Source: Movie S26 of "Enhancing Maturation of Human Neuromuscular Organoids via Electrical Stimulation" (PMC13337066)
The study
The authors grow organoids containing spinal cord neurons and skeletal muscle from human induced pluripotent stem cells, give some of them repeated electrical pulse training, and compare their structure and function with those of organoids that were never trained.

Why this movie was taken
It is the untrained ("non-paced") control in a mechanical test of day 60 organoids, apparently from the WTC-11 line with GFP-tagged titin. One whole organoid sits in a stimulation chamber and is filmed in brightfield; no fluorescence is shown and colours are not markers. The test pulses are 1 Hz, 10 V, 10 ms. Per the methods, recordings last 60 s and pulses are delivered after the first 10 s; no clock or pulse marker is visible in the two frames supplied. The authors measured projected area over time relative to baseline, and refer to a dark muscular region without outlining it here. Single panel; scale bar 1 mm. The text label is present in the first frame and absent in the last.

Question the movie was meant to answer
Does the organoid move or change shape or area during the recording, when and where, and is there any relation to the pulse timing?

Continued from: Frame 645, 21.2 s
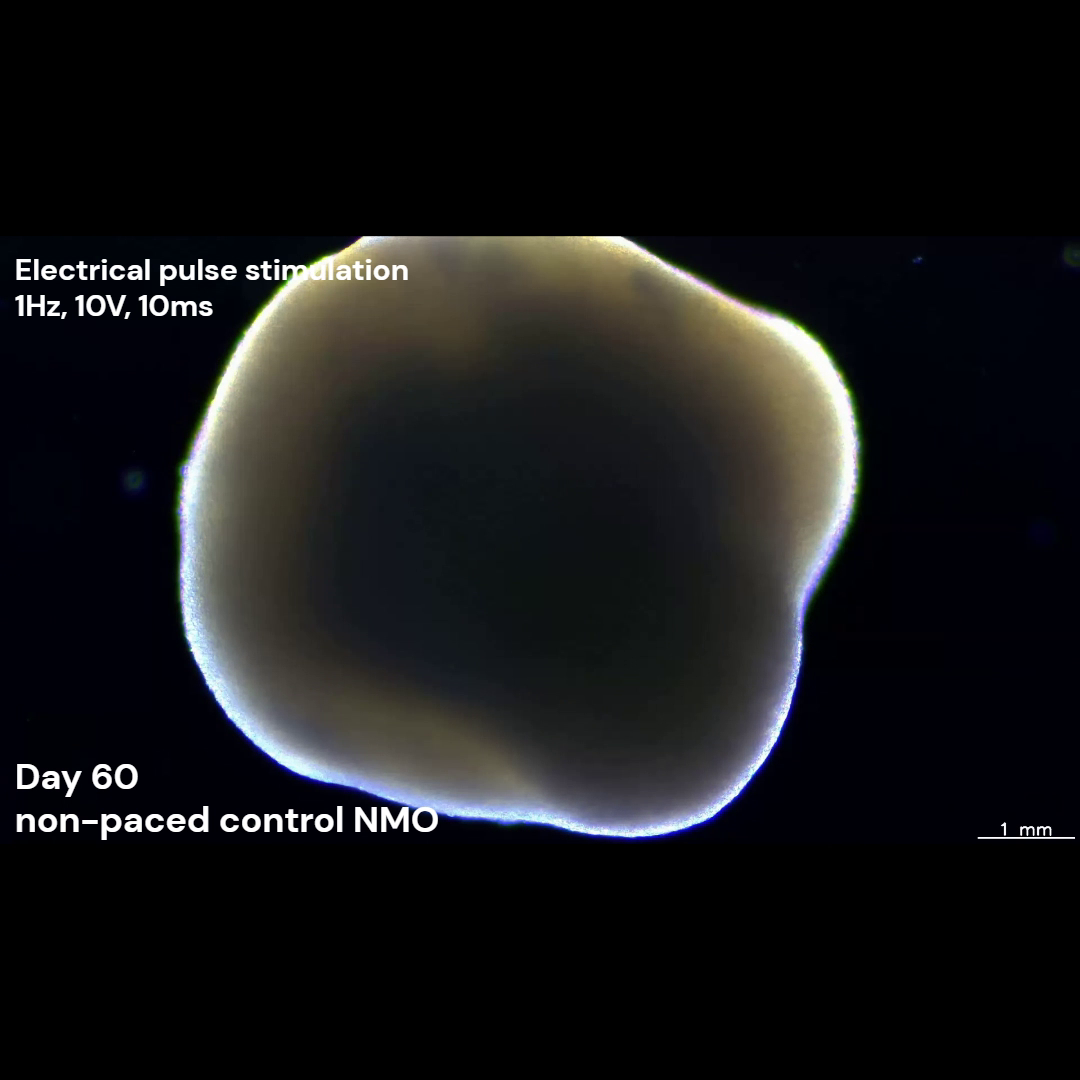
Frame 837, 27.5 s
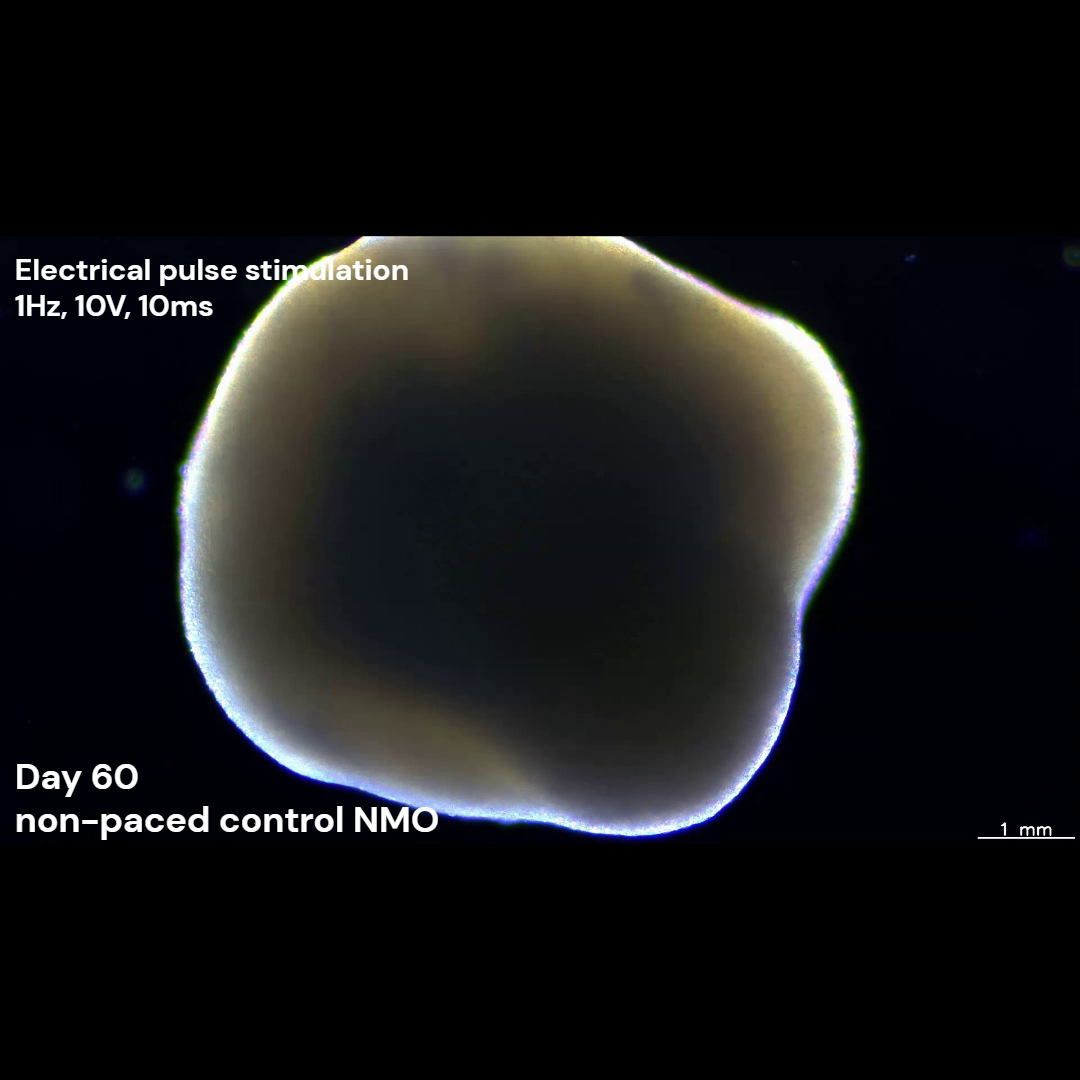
The untrained muscle twitches about seven more times at close to 1 Hz, and the interval ends near the peak of the last one. The dark lobe is about 29 µm inside its resting outline at 27.5 s, compared with 18 µm in the relaxed state at 21.2 s. This difference is one twitch, not a slow creep: between contractions the flank still returns to about 18 µm. The lower margin beside the pale tongue makes the same movement, in step.

Twitch size changes little, at roughly 13 µm on the dark lobe, so each pulse probably recruits a similar set of fibres and their calcium stores refill between pulses. The protruding lobe moves by only 2 to 3 µm per pulse and the opposite flank by about 1 µm, so most of the force acts near the dark lobe and is absorbed by the bulky tissue around it.

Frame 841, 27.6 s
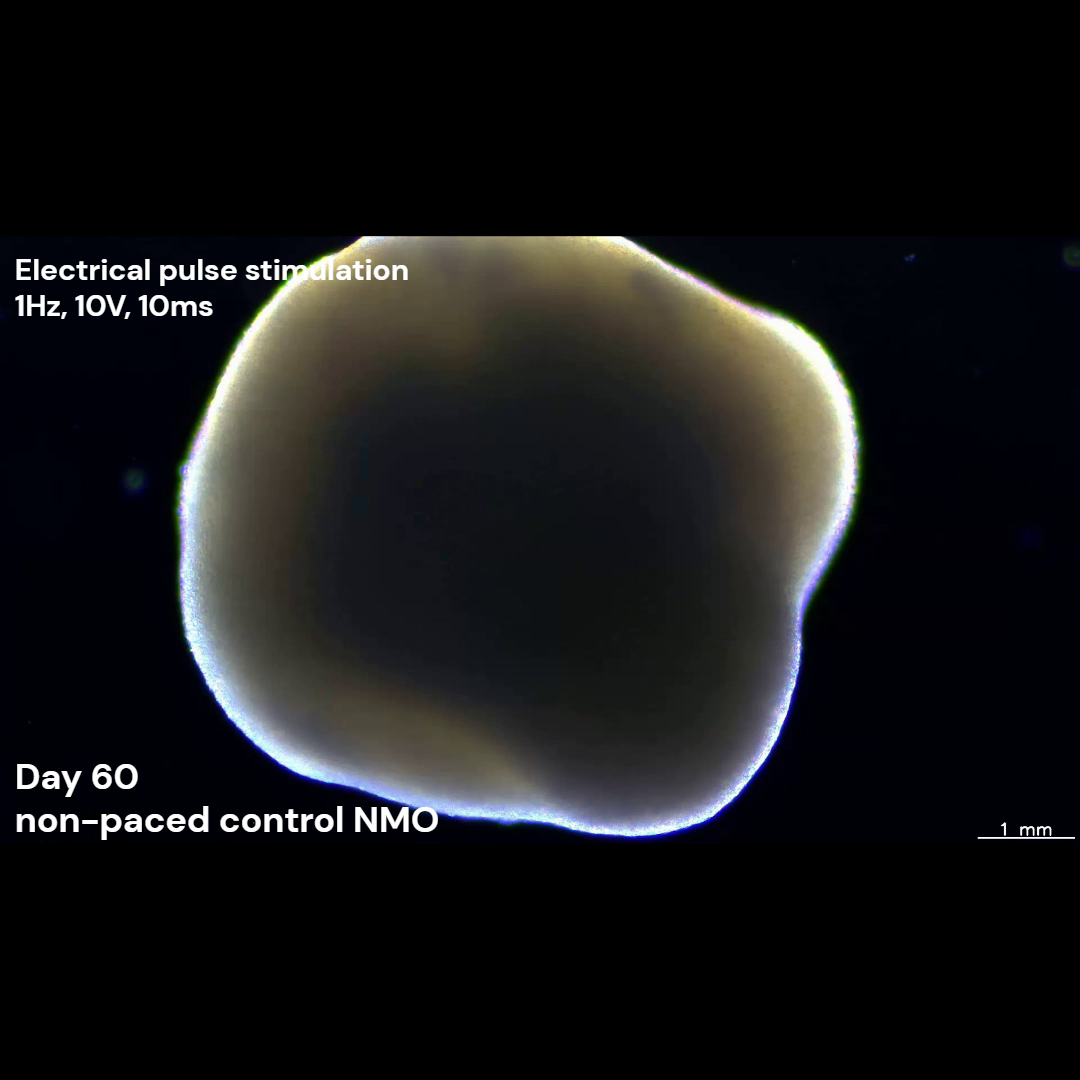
The muscle is held at the peak of a twitch over this tenth of a second. The dark lobe and the lower margin beside the pale tongue remain about 28 and 23 µm inside their resting outlines, within about 1 µm of where they stood at the start of the interval, so the stillness is a contraction at its turning point rather than an absence of response. At this moment shortening by cross-bridges is probably balanced by the elastic resistance of the surrounding tissue, before falling calcium lets the fibres relax.

The inward movement that led here took about 0.3 s. Twitch force in engineered human muscle peaks after about 0.1 s (PMC9745484), so the slower displacement probably reflects soft tissue lagging behind the force, less mature fibres, or both. The surface cells on the flank facing the medium stay still because little of this force reaches that side.

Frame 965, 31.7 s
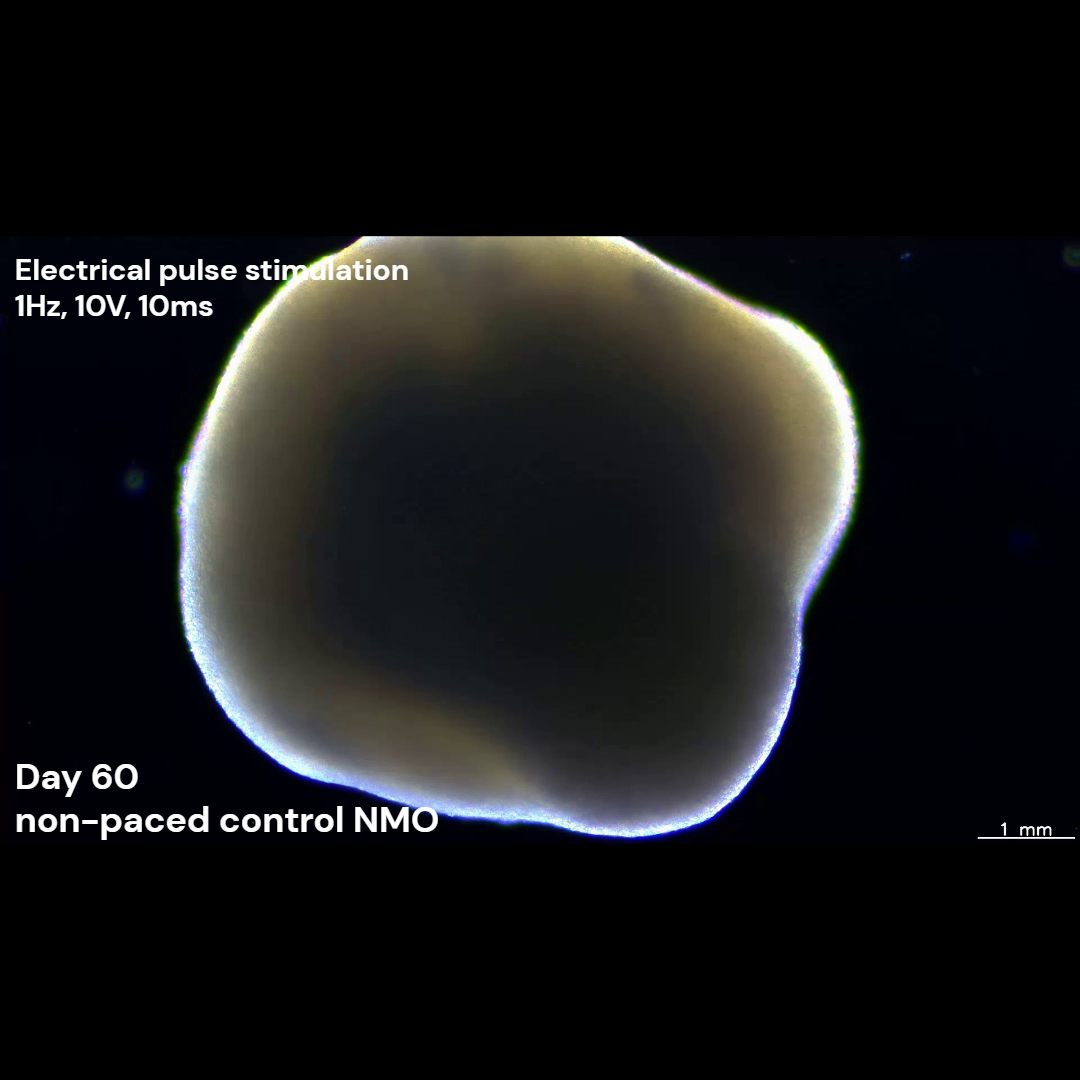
The untrained muscle relaxes from the last twitch and contracts four more times at close to 1 Hz. The dark lobe swings between about 30 and 13 µm inside its resting outline, roughly 13 µm per twitch, and at 31.7 s it is partway through relaxing. The relaxed position continues its slow outward return, so there is no gradual shortening.

The pattern shows where the working muscle probably lies. Two stretches of margin move most: the flank from the indentation along the upper dark lobe, and the lower margin where this lobe meets the pale tongue. The tip of the lobe between them and the opposite flank barely move. Fibres crossing the dark region between these two stretches, or separate bundles close to each, would give this result. Brightfield cannot show the fibres, so titin-GFP imaging of this lobe would be needed to trace them.

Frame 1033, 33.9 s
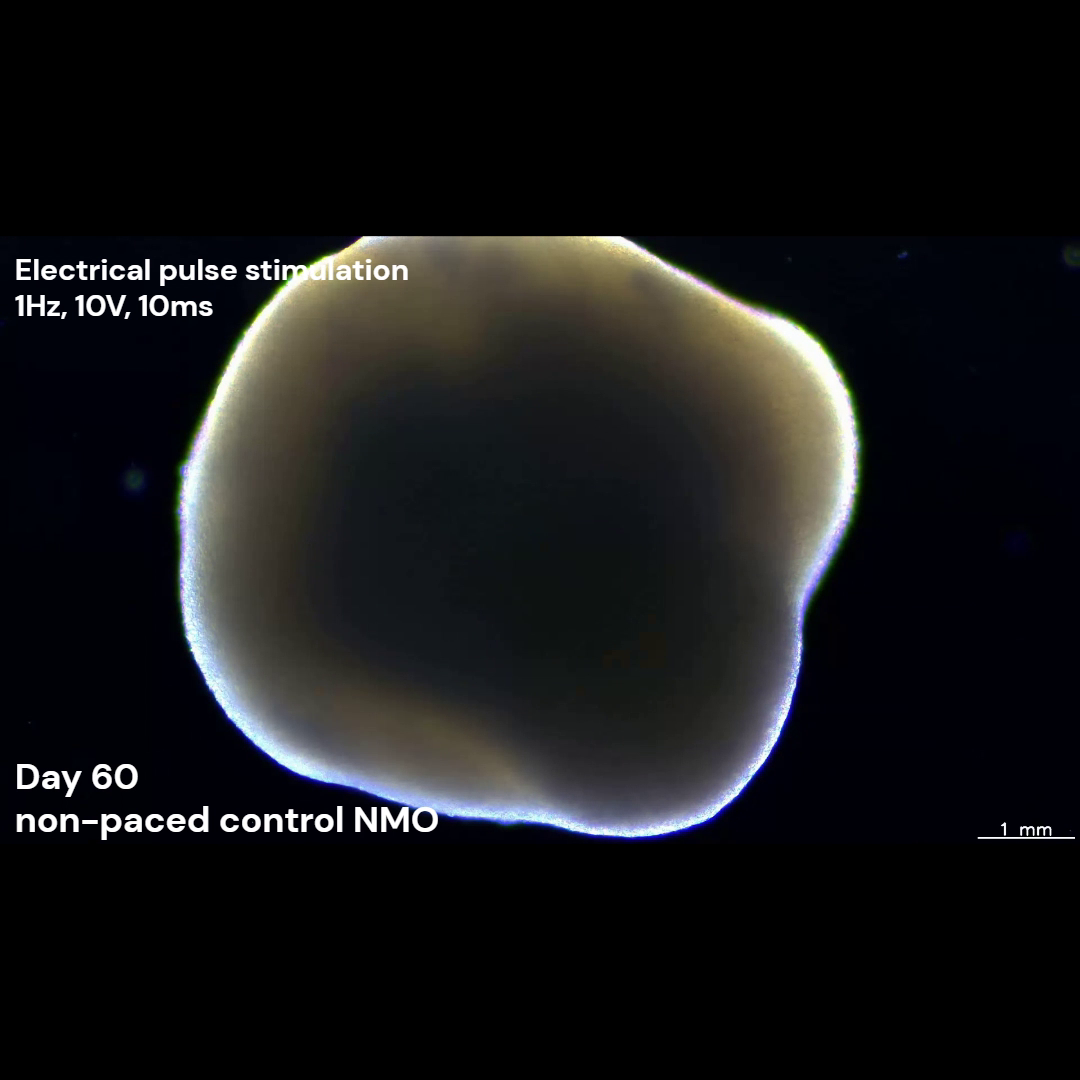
The untrained muscle twitches twice more, still in time with the expected pulses. The dark lobe moves by roughly 12 µm with each twitch and is nearly relaxed at 33.9 s, about 18 µm inside its resting outline; the lower margin beside the pale tongue moves with it.

After about two dozen contractions, the twitch on the dark lobe has fallen from nearly 20 µm to a little over 10 µm, while the lower margin has lost less. Some of this could be fatigue, reduced calcium release or failing transmission at immature neuromuscular junctions. Healthy fibres would usually have time to recover between pulses at 1 Hz, so run-down at the junctions is plausible if axons are part of the route. A mechanical cause is also possible: as the tissue returns toward its resting shape, the same force may act on fibres of different length. No pulse is skipped, so excitation itself remains reliable.

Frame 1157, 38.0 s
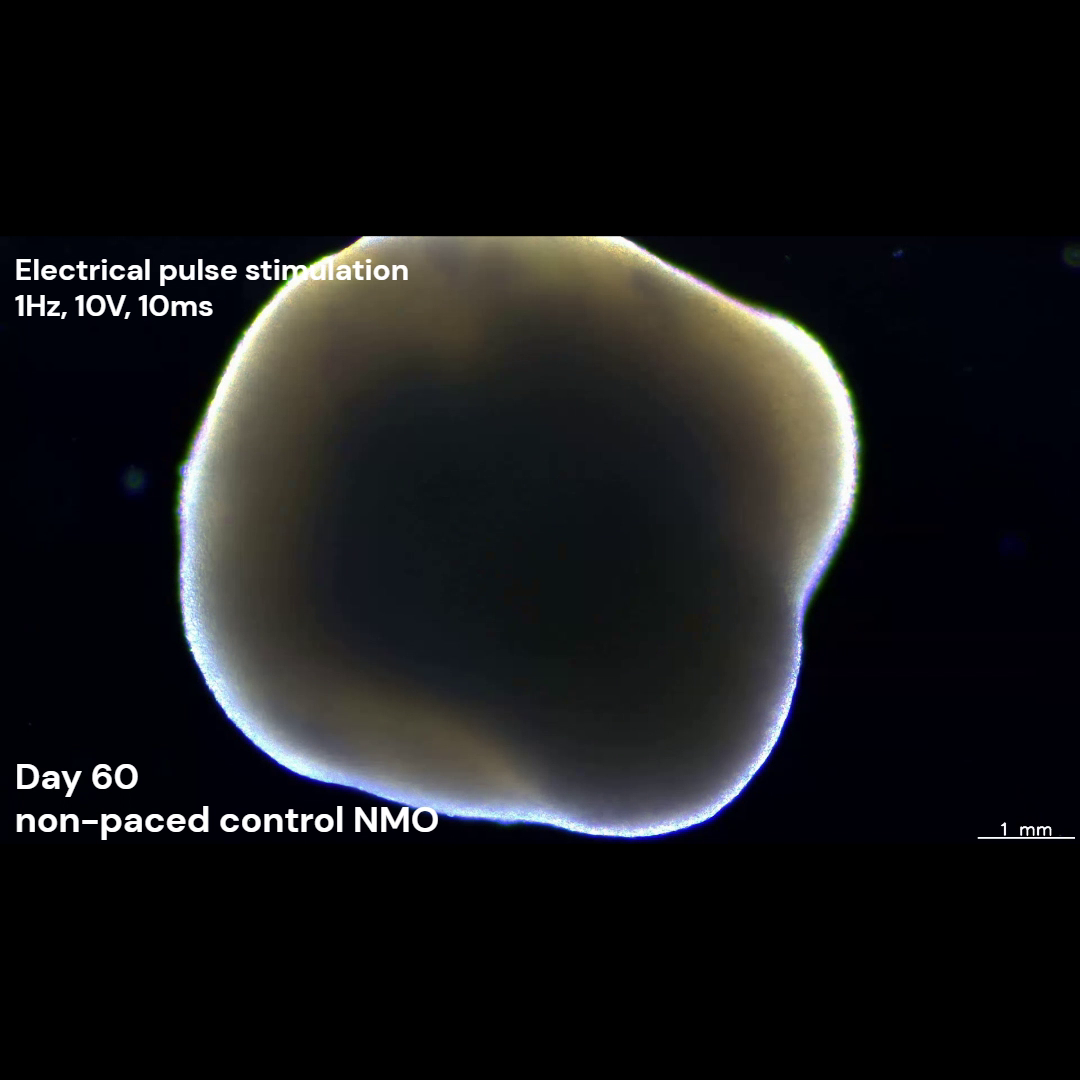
The untrained muscle contracts four more times at close to 1 Hz, by roughly 10 to 12 µm at the dark lobe and a similar amount at the lower margin. At 38.0 s it is relaxed, just before another twitch, and the lobe sits about 16 µm inside its resting outline.

The relaxed margin shows no slow tightening. Long field pulses can injure muscle membranes, letting calcium leak in and holding fibres in contracture. Here the part of the shortening that persists between twitches has shrunk since the first pulses rather than grown, which argues against progressive damage of that kind. The remaining offset could still be a small contracture, residual tension from fibres that do not relax fully within one second, or soft tissue that has not finished recoiling. Stopping the pulses and watching whether the lobe returns would separate an active hold from a passive one.

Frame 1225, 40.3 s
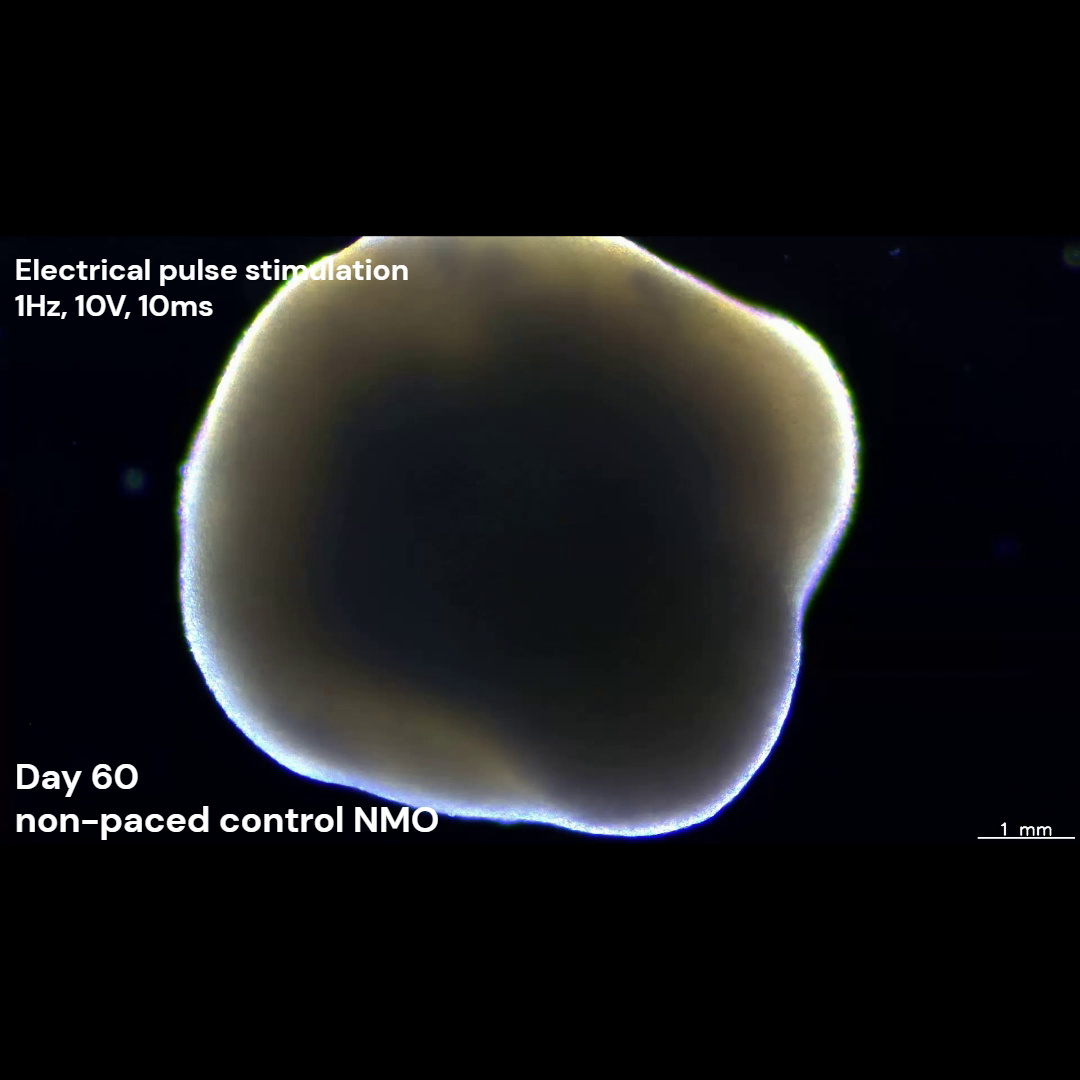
The untrained muscle twitches twice more and is well into a third contraction at 40.3 s, when the dark lobe is pulled about 23 µm inside its resting outline, compared with 16 µm at 38.0 s. The lower margin rises in step by about 8 µm between the same moments.

The tissue border beside the dark lobe takes part. Where the dark interior meets the pale tongue, close to the margin, the boundary still shifts by several micrometres with each twitch in the same rhythm, so both tissues are carried along together. This fits fibres shortening in the dark tissue and pulling on paler tissue attached to it, though the movement alone does not show which side generates the force. If the border separates muscle from neural tissue, the two must be mechanically joined there. Brightfield cannot confirm the identity of either, and the slight dimming of the pale tissue is not itself a sign of contraction.

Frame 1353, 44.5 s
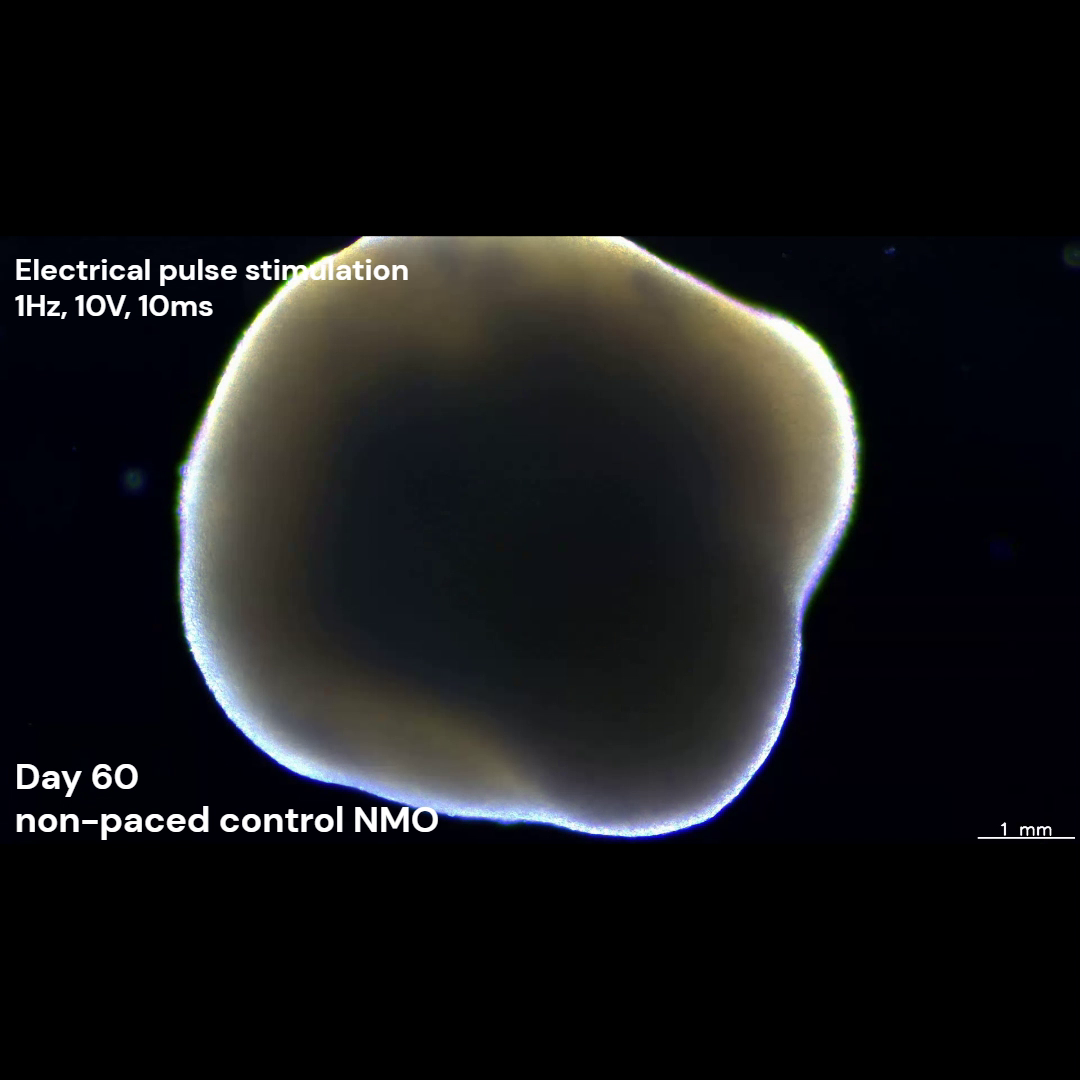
The untrained muscle completes one twitch and makes four more, the last near its peak at 44.5 s. The dark lobe still moves by about 12 µm with each contraction and the lower margin by about 11 µm, again at close to 1 Hz. Particles in the medium drift smoothly meanwhile; their steady drift is unlike the abrupt pull and slower release of the tissue.

The response no longer falls clearly, and it does not grow. In mature fast muscle, repeated activation can strengthen twitches as calcium-calmodulin activates myosin light chain kinase, although 1 Hz is a weak stimulus for this. The absence of growth fits that low rate, and would also fit immature or slow fibres with little of this response. A near-constant twitch suggests that calcium release, reuptake and excitability have settled into a steady balance after the early decline.

